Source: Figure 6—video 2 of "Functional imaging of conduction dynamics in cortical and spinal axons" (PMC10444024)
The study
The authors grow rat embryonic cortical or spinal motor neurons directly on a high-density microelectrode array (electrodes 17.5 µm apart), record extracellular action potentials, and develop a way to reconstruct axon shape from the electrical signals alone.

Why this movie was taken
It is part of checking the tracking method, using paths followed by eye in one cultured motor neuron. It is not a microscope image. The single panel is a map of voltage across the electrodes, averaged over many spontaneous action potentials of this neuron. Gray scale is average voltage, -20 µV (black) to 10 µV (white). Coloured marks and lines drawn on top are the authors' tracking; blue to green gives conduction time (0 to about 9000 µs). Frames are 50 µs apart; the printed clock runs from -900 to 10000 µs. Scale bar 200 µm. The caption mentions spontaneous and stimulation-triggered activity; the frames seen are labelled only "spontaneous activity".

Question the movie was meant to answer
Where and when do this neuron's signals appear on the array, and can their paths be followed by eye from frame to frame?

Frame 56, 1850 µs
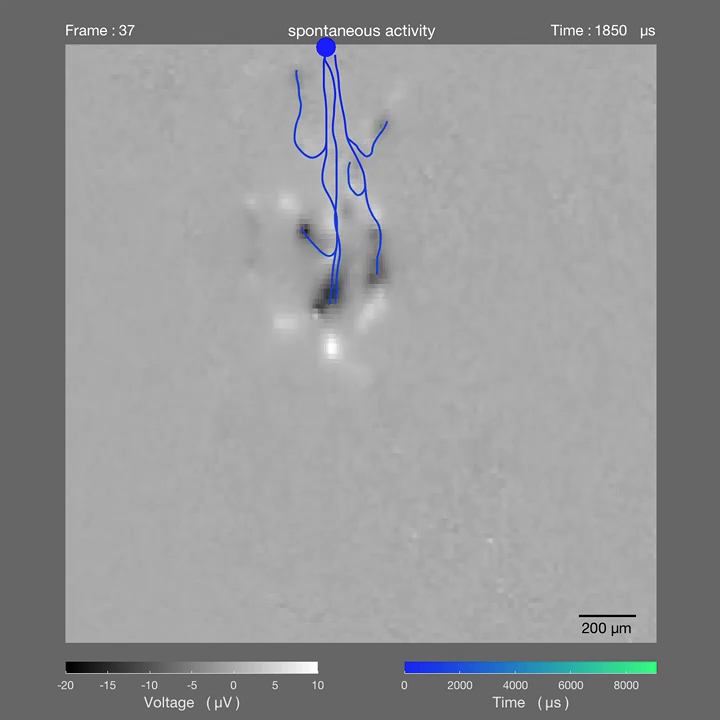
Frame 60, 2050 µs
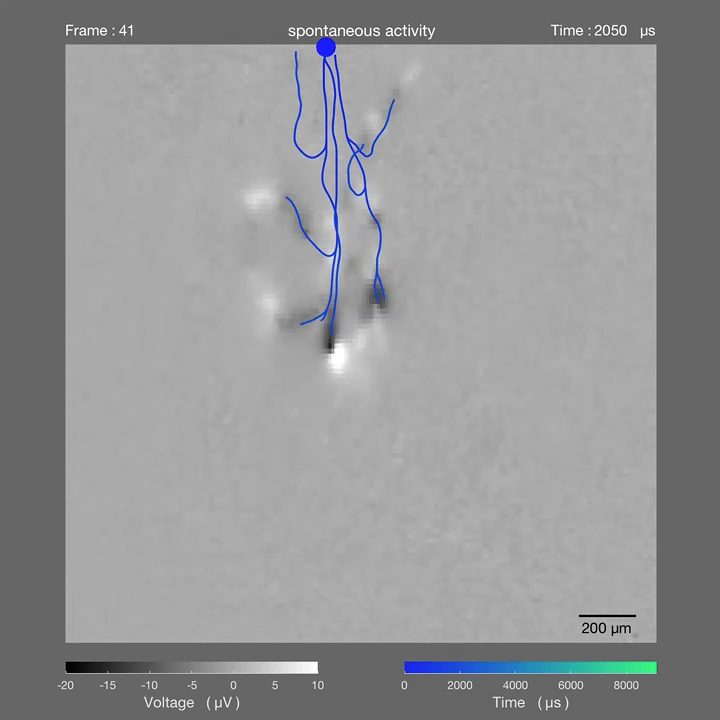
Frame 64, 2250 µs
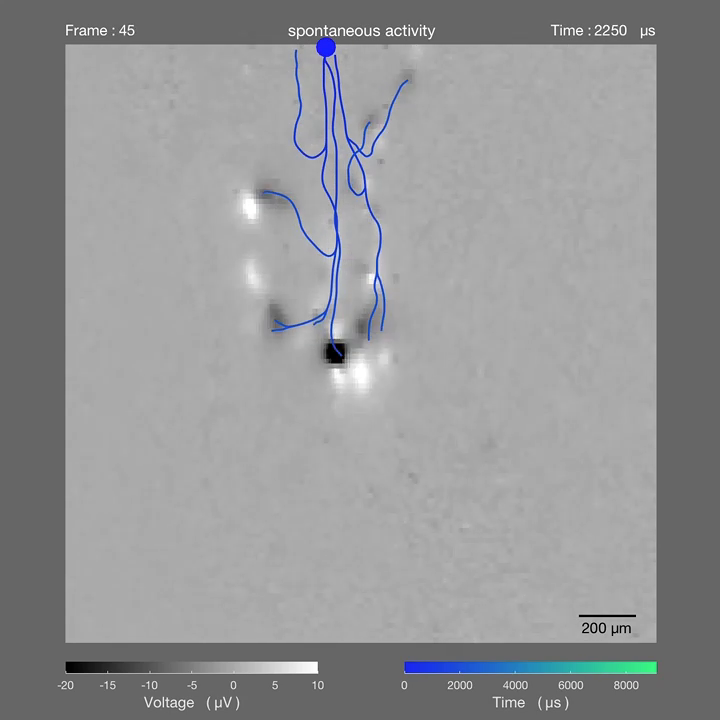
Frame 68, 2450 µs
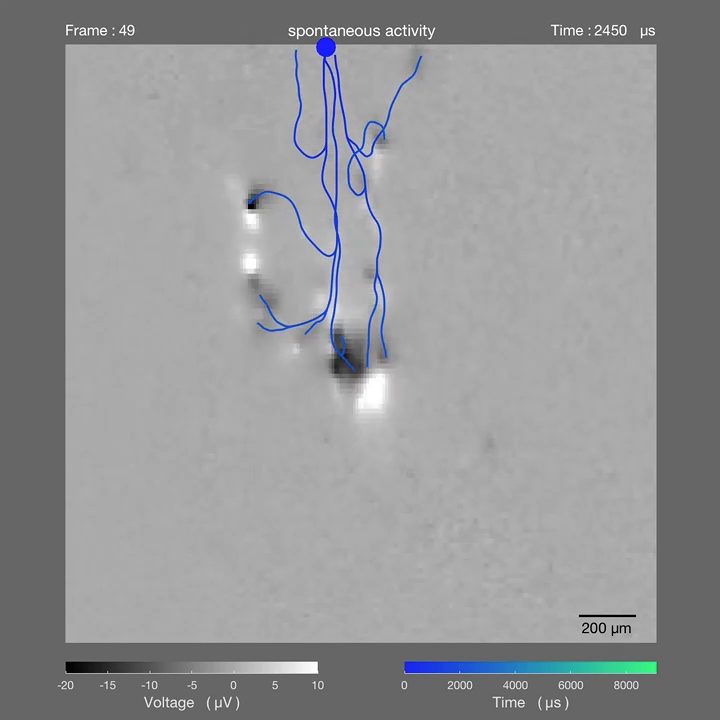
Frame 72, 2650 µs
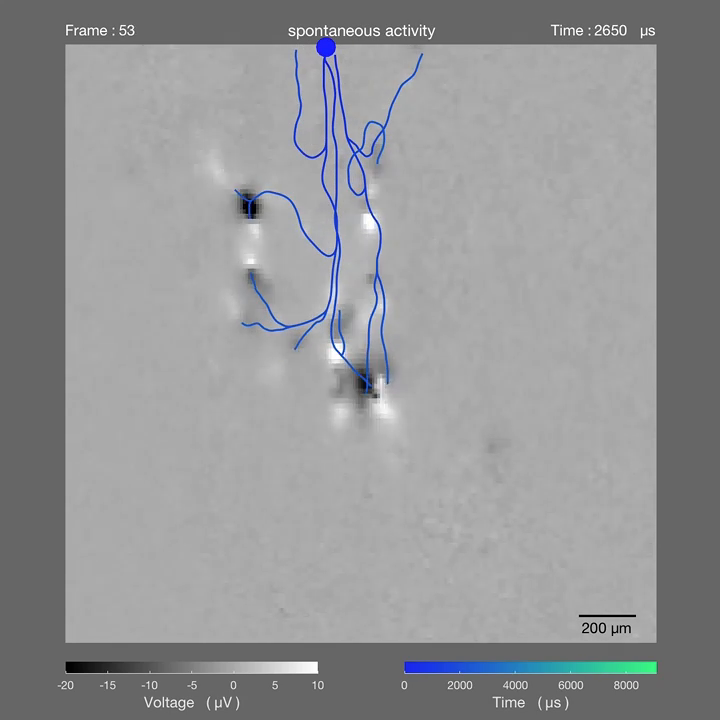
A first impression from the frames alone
Two hotspots are weakly negative 1 to 2 ms before their own spike, then positive, then strongly negative. The frames show a faint, stationary, untracked sink at about the place where the facing arm's strong sink stands near 3100 µs. That place turns positive around 2250-2650 µs before it fires. The large main-axon site repeats the order: weak sink, positivity from about 3600 µs, sink beyond -20 µV at 4200-4450 µs. The earlier notes treated both faint sinks as unrelated untracked sources. Cable theory predicts outward (positive) current ahead of a spike, so an early negativity is unexpected. The lead is similar at both sites, which suggests an acausal filter lobe or other processing effect at strongly coupled electrodes. Against a universal filter effect, the main-axon site that fires at 2250 µs is positive, not negative, more than 1 ms beforehand. A faster unseen branch of the same neuron ending at each site, or a slow local inward current, remain possible.

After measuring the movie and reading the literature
Two axon spots dip before their own spike
In the averaged recording of one motor neuron's own firing, two places on its axon turn slightly negative about a millisecond before the impulse's usual positive-then-negative signal reaches them; when the same neuron was fired by electrical pulses, the one place that still responded showed no such sustained dip, and the cause is not known.

The tests that would settle the cause, unfiltered single trials, unclipped voltages and an image of any second fibre, cannot be run on this movie. What follows concerns two sites in one neuron.

An impulse approaching along an axon normally makes the fluid beside the next stretch slightly positive, then strongly negative as it arrives. The first reader noticed two places that turn weakly negative first. That order is there. At the three-way site on the main axon the average falls to -3.3 uV between 2450 and 3500 us, swings positive, and passes -20 uV from about 4250 us; the dip sits within one electrode of the later spike. At the facing-arms site it reaches -1.7 uV from 700 to 2050 us, then positivity, then about -15 uV near 3100 us. There the dip is a longer patch with a second minimum about 140 um up the untracked gap. Only these 2 of 29 testable sites go below -1 uV beforehand. However, 4 of 6 faint blobs found in a separate search are not followed by a strong sink.

The companion movie shows the same neuron driven by stimulation. At the three-way site, stimulation at the initial segment gives one brief sample of about -2 uV. Stimulation of the left distal branch, whose impulse arrives along the same final branch, gives the textbook positive foot of +1 to +1.5 uV. This argues against a fixed property of that electrode. The facing-arms site fires in none of three stimulated runs, so it cannot be tested, and the spontaneous average contains activity that the evoked ones lack. Brief dips below -1 uV do occur elsewhere, in 7 of 89 stimulated sites and 2 of 56 sites in two other neurons, but none listed is as sustained.

Processing remains a serious rival. These two sites carry the broadest sinks in the arbor, and a zero-phase filter would give broad signals an early lobe. Low-frequency content is similar in spontaneous and stimulated averages, and simulated lobes were smaller than the dip, but display clipping makes this inconclusive.

A slow inward current in the axon would be the interesting reading. Impulses take longer from trunk to this site in the spontaneous movie (about 2.1 ms against 1.5-1.7 ms), but the positive foot counts against it unless the current depends on activity state, which is untested. My best guess, about 40%, is a second source, a fine branch or a loosely correlated neighbour.

I found the dip neither in the source text and figures opened nor in related papers. It is a real feature of one average, without a settled cause.

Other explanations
1. Acausal filter lobe or other processing, about 30%. For: A and B are the two broadest sinks; B also has a late negative lobe (-2 uV, 6200-6900 us), so the dips look roughly symmetric; similar lead at both; spontaneous data pass through Spyking-Circus, whose paper describes a third-order Butterworth high-pass (zero-phase or not is not stated in the passage). Against: low-frequency content is similar in spontaneous and stimulated averages (200 Hz: 0.16 against 0.14, 0.17, 0.11; 300 Hz: 0.36 against 0.23, 0.36, 0.28); zero-phase filtering of B's stimulated waveform gave at most -0.9 uV at 100-300 Hz and -1.7 uV at 500 Hz; A1 has a dip out of proportion to its own sink. Clipped input makes this test inconclusive.
2. Slow local inward current in this axon, about 12%. For: co-location at B; slower trunk-to-B conduction in the spontaneous movie (about 2.1 ms against about 1.5 and 1.6-1.7 ms), with a longer positive phase. Against: positive foot in stimulation III on the same final branch.
3. Faster trials smeared by averaging, about 5%. Against: trunk sites show a positive foot, no early dip.
4. Recordings made at different times, changed geometry, volume conduction or other, about 13%; recording dates not found.

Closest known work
Nearest opened: PMC5617635 (passages), which models how branching and ending reshape an axon's extracellular waveform; same: waveform depends on local axon geometry; differs: the first phase described is positive, with no negative phase before it. PMC5021702 (passages): cultured neurite spikes are positive, negative, positive; no earlier negative phase in the passages. PMC5633342 (passages): same recording and averaging in cortical axons; no early dip in the passages. PMC10507124 (passages): return currents give positive phases just before spikes, the opposite sign. PMC5373639 (passages): filters distort spike shape, supporting the processing rival in general. PMC5897014 (passage): sorter's filter. PMC8289866 (abstract only): short-latency coupling between cultured neurons. Left as new: only an unexplained early dip at 2 sites of one neuron.

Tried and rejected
Noise: B's dip is about 10 times its own baseline SD and A's about 18 times; no blobs in two early windows (-900 to 300 us) but 6 in a late window (9000-9600 us), so faint blobs alone are not rare. Universal lobe scaling with amplitude: rejected, equally strong sites lack it. Faster-trial ghost: rejected by the trunk's positive foot. Fixed property of the electrode at B: argued against by the positive foot in stimulation III. Zero-phase filter: weakened, not excluded. Faint stationary spots in Fig 7's motor neuron, seen by eye: not matched to later strong sites (0 of 37). Repeated end frames 221-239 lie outside the range used.

